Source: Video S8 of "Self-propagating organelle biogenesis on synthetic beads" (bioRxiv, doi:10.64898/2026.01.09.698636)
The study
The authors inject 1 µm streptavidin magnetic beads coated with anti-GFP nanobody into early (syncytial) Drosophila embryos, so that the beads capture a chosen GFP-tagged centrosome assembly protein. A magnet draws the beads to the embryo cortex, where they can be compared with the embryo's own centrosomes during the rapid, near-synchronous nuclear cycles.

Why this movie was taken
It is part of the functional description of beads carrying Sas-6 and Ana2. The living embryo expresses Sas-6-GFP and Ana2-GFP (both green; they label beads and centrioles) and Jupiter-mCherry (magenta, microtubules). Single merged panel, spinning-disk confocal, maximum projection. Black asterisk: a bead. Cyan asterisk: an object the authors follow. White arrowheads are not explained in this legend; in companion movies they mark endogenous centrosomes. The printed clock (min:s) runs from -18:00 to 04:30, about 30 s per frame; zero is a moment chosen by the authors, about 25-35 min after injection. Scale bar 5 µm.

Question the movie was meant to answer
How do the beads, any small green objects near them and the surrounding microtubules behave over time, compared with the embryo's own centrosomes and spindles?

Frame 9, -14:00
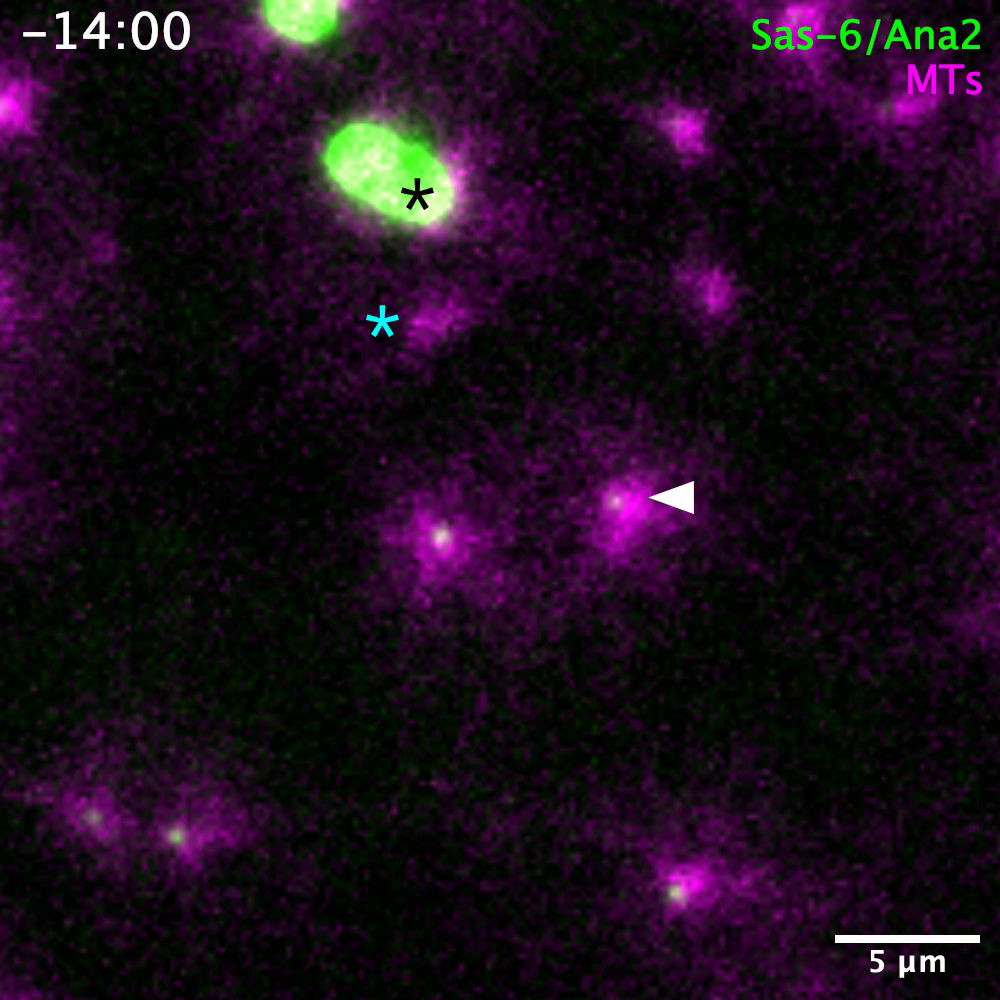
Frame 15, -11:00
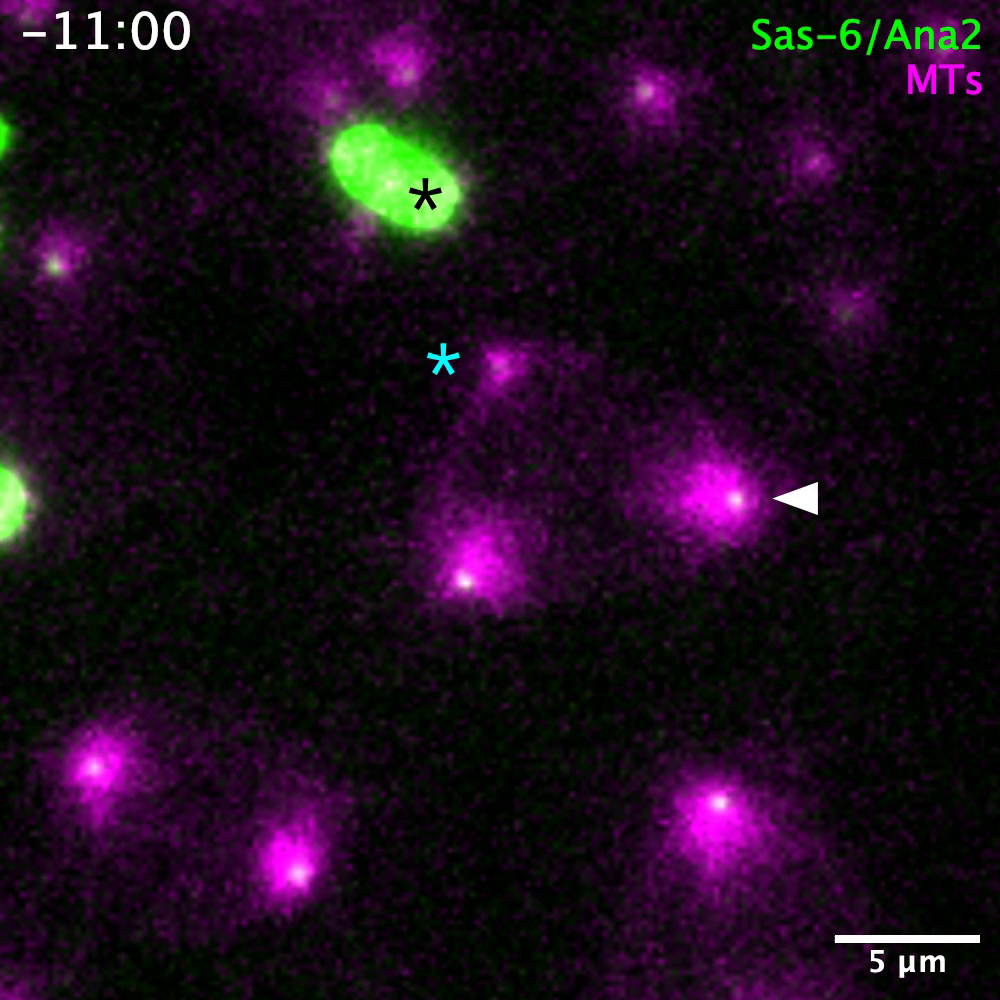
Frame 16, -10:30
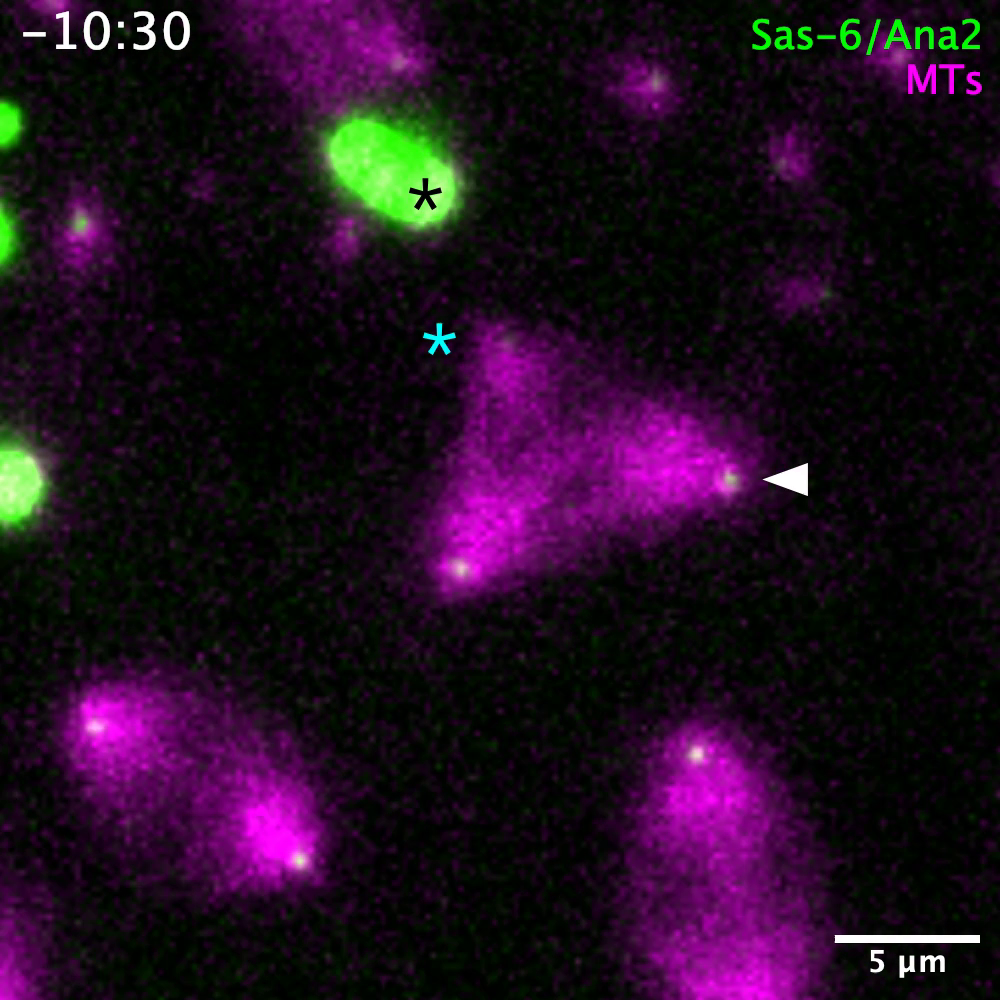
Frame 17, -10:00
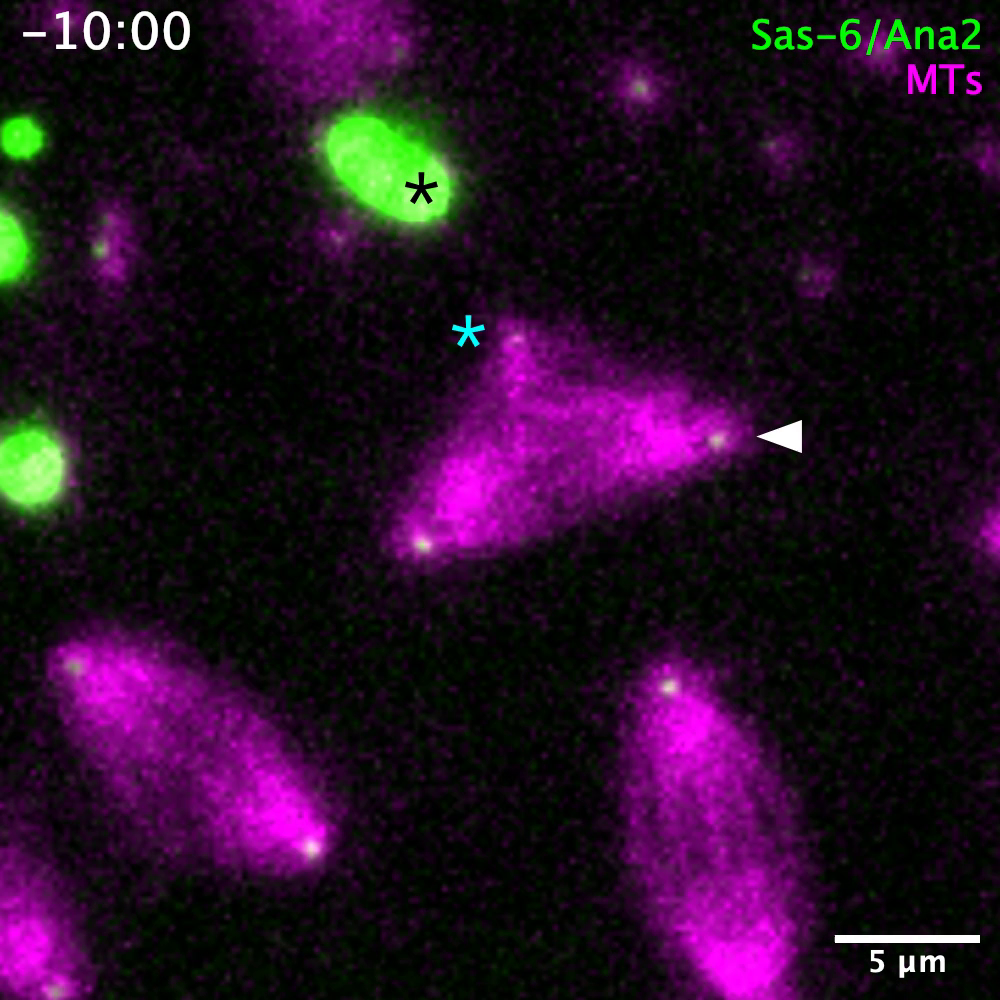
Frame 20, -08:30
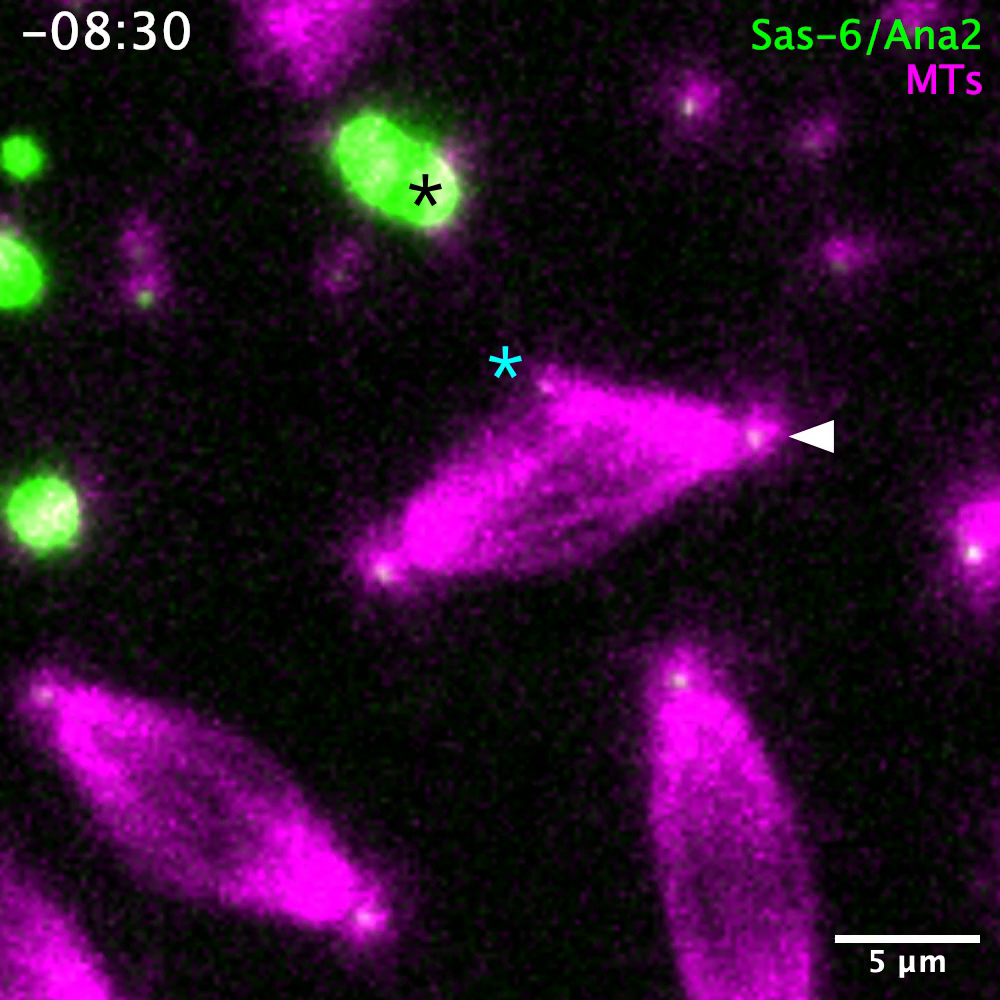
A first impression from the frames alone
One small body becomes a third spindle pole in two successive mitoses while gaining Sas-6/Ana2. Seen: the body sits at the nuclear rim, opens into a microtubule cone when the array forms at -10:30, survives exit as a single focus, and does the same at -01:00. Its Sas-6/Ana2 rises from about a quarter of a centrosome's to near equality by 04:30. Known: extra centrosomes can make multipolar spindles. Inferred: the body is heritable and matures over cycles, and proximity to chromatin is enough to recruit it. Its bead origin is likely but unproven, because no focus was seen on the bead first.

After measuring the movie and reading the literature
Bead-born centrosome copy makes a third spindle pole
A small particle next to a bead acts as an extra spindle pole in two divisions in a row while gaining centriole protein, as the authors themselves report; in the last frames this one particle also appears to split off a faint partner that they do not mention.

Three tests could not be run. The movie is a projection, so the particle's depth is unknown; no green focus is resolved on the bead before the particle appears; and no chromatin marker or manipulation tests what recruits it.

Beads carrying Sas-6 and Ana2 give rise to small particles that behave like centrosomes. One of them sits by a nucleus and becomes an extra spindle pole in 2 of 2 mitoses filmed. It lies at the nuclear rim, becomes the apex of a microtubule cone at -10:30, leaves as a small aster, and forms a third corner again at -01:00. Its largest steps are 3.2 and 2.7 um, and no other detected focus lies within 4.2 um in frames 13-43.

Its Sas-6/Ana2 signal rises 2.2-fold between the two mitoses while the reference rises 1.17-fold: from 0.34 of a centrosome to 0.65, ending at 0.8-1.0. Against this, the rise is uneven, the reference changes from one centrosome to two, and the end value depends on the reference chosen. The direction is firmer than the numbers.

At the first exit the particle stays single. At the second, a faint focus separates to about 2 um, clear in two of four frames, as endogenous pairs also separate. An unequal division is the likelier reading, about 70%.

The interpretation is partly supported. Persistence and maturation are supported for this particle. Bead origin is suggested by a microtubule tuft leaving the bead and stated by the authors. That nearness to chromatin suffices is untested.

A second particle, in S6, also makes a third pole at about half the signal of its two centrosomes. It divides as that mitosis ends, so pole function a whole cycle before division holds for 1 of 2 particles. Beads make third poles in S9 and S4. The two-mitosis repeat was seen only in S8.

The source paper already contains the finding: birth and both pole times in the S8 legend, maturation, equalising and unequal pairs in the S6 legend and Fig S3, and slightly lower average Sas-6/Ana2 in Fig S14. De novo asters joining fly spindles are described in Drosophila ananassae. What is left is small: numbers for this particle, its probable faint partner, and pole-making below centrosomal level in 2 of 2 particles. Depth-resolved tracking of many particles with a chromatin marker would test that last point.

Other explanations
1) Different bodies in the two mitoses: about 3%. Nearest other detected focus is always farther than the step; a very dim body could be missed.
2) Brightness rise is depth, focus or scaling as the whole cause: about 10%. References change 1.17-fold and spot width stays about 5-7 px; depth itself not testable here.
3) Displaced endogenous centrosome: about 5%. It begins far dimmer and appears beside the bead.
4) Faint second focus is a passing particle or noise: about 30%. Clear in only 2 of 4 frames, but it starts beside the body as endogenous pairs separate and no other such neighbour appears in frames 13-43.

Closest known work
Nearest, opened: the source preprint 10.64898/2026.01.09.698636. Same particle, same times, and the same maturation rule in a sister movie. Left as new: numbers for this particle and its probable faint partner.
PMC9910410 (opened, passages): de novo asters in parthenogenetic Drosophila ananassae eggs join spindles, with tripolar spindles in later cycles; described cytologically, no beads.
PMC1885955 (opened, passages): overexpressed Sas-6, Sas-4 or Sak drives de novo centriole-like structures in fly eggs; no bead, no repeated third pole in the passages read.
PMC4709270 (opened, passages): human de novo centrioles are error-prone, yet some mature and duplicate.
PMC7328145 (search abstract only): Sas-6/Ana2 particles in fly eggs, not called centrioles.

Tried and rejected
Brightening as a global or display effect: references rise only 1.17-fold. Saturation: particle unsaturated, one late reference saturated. Identity swap: no detected focus within a step. 'One focus at both exits': dropped for the second exit. 'Pole function a full cycle before division' as a general order: narrowed, since S6 goes against it. A repeat of the two-mitosis case in S4, S6, S9, S15: not found. A first run of the S6 photometry failed with an error and was rerun as a check.

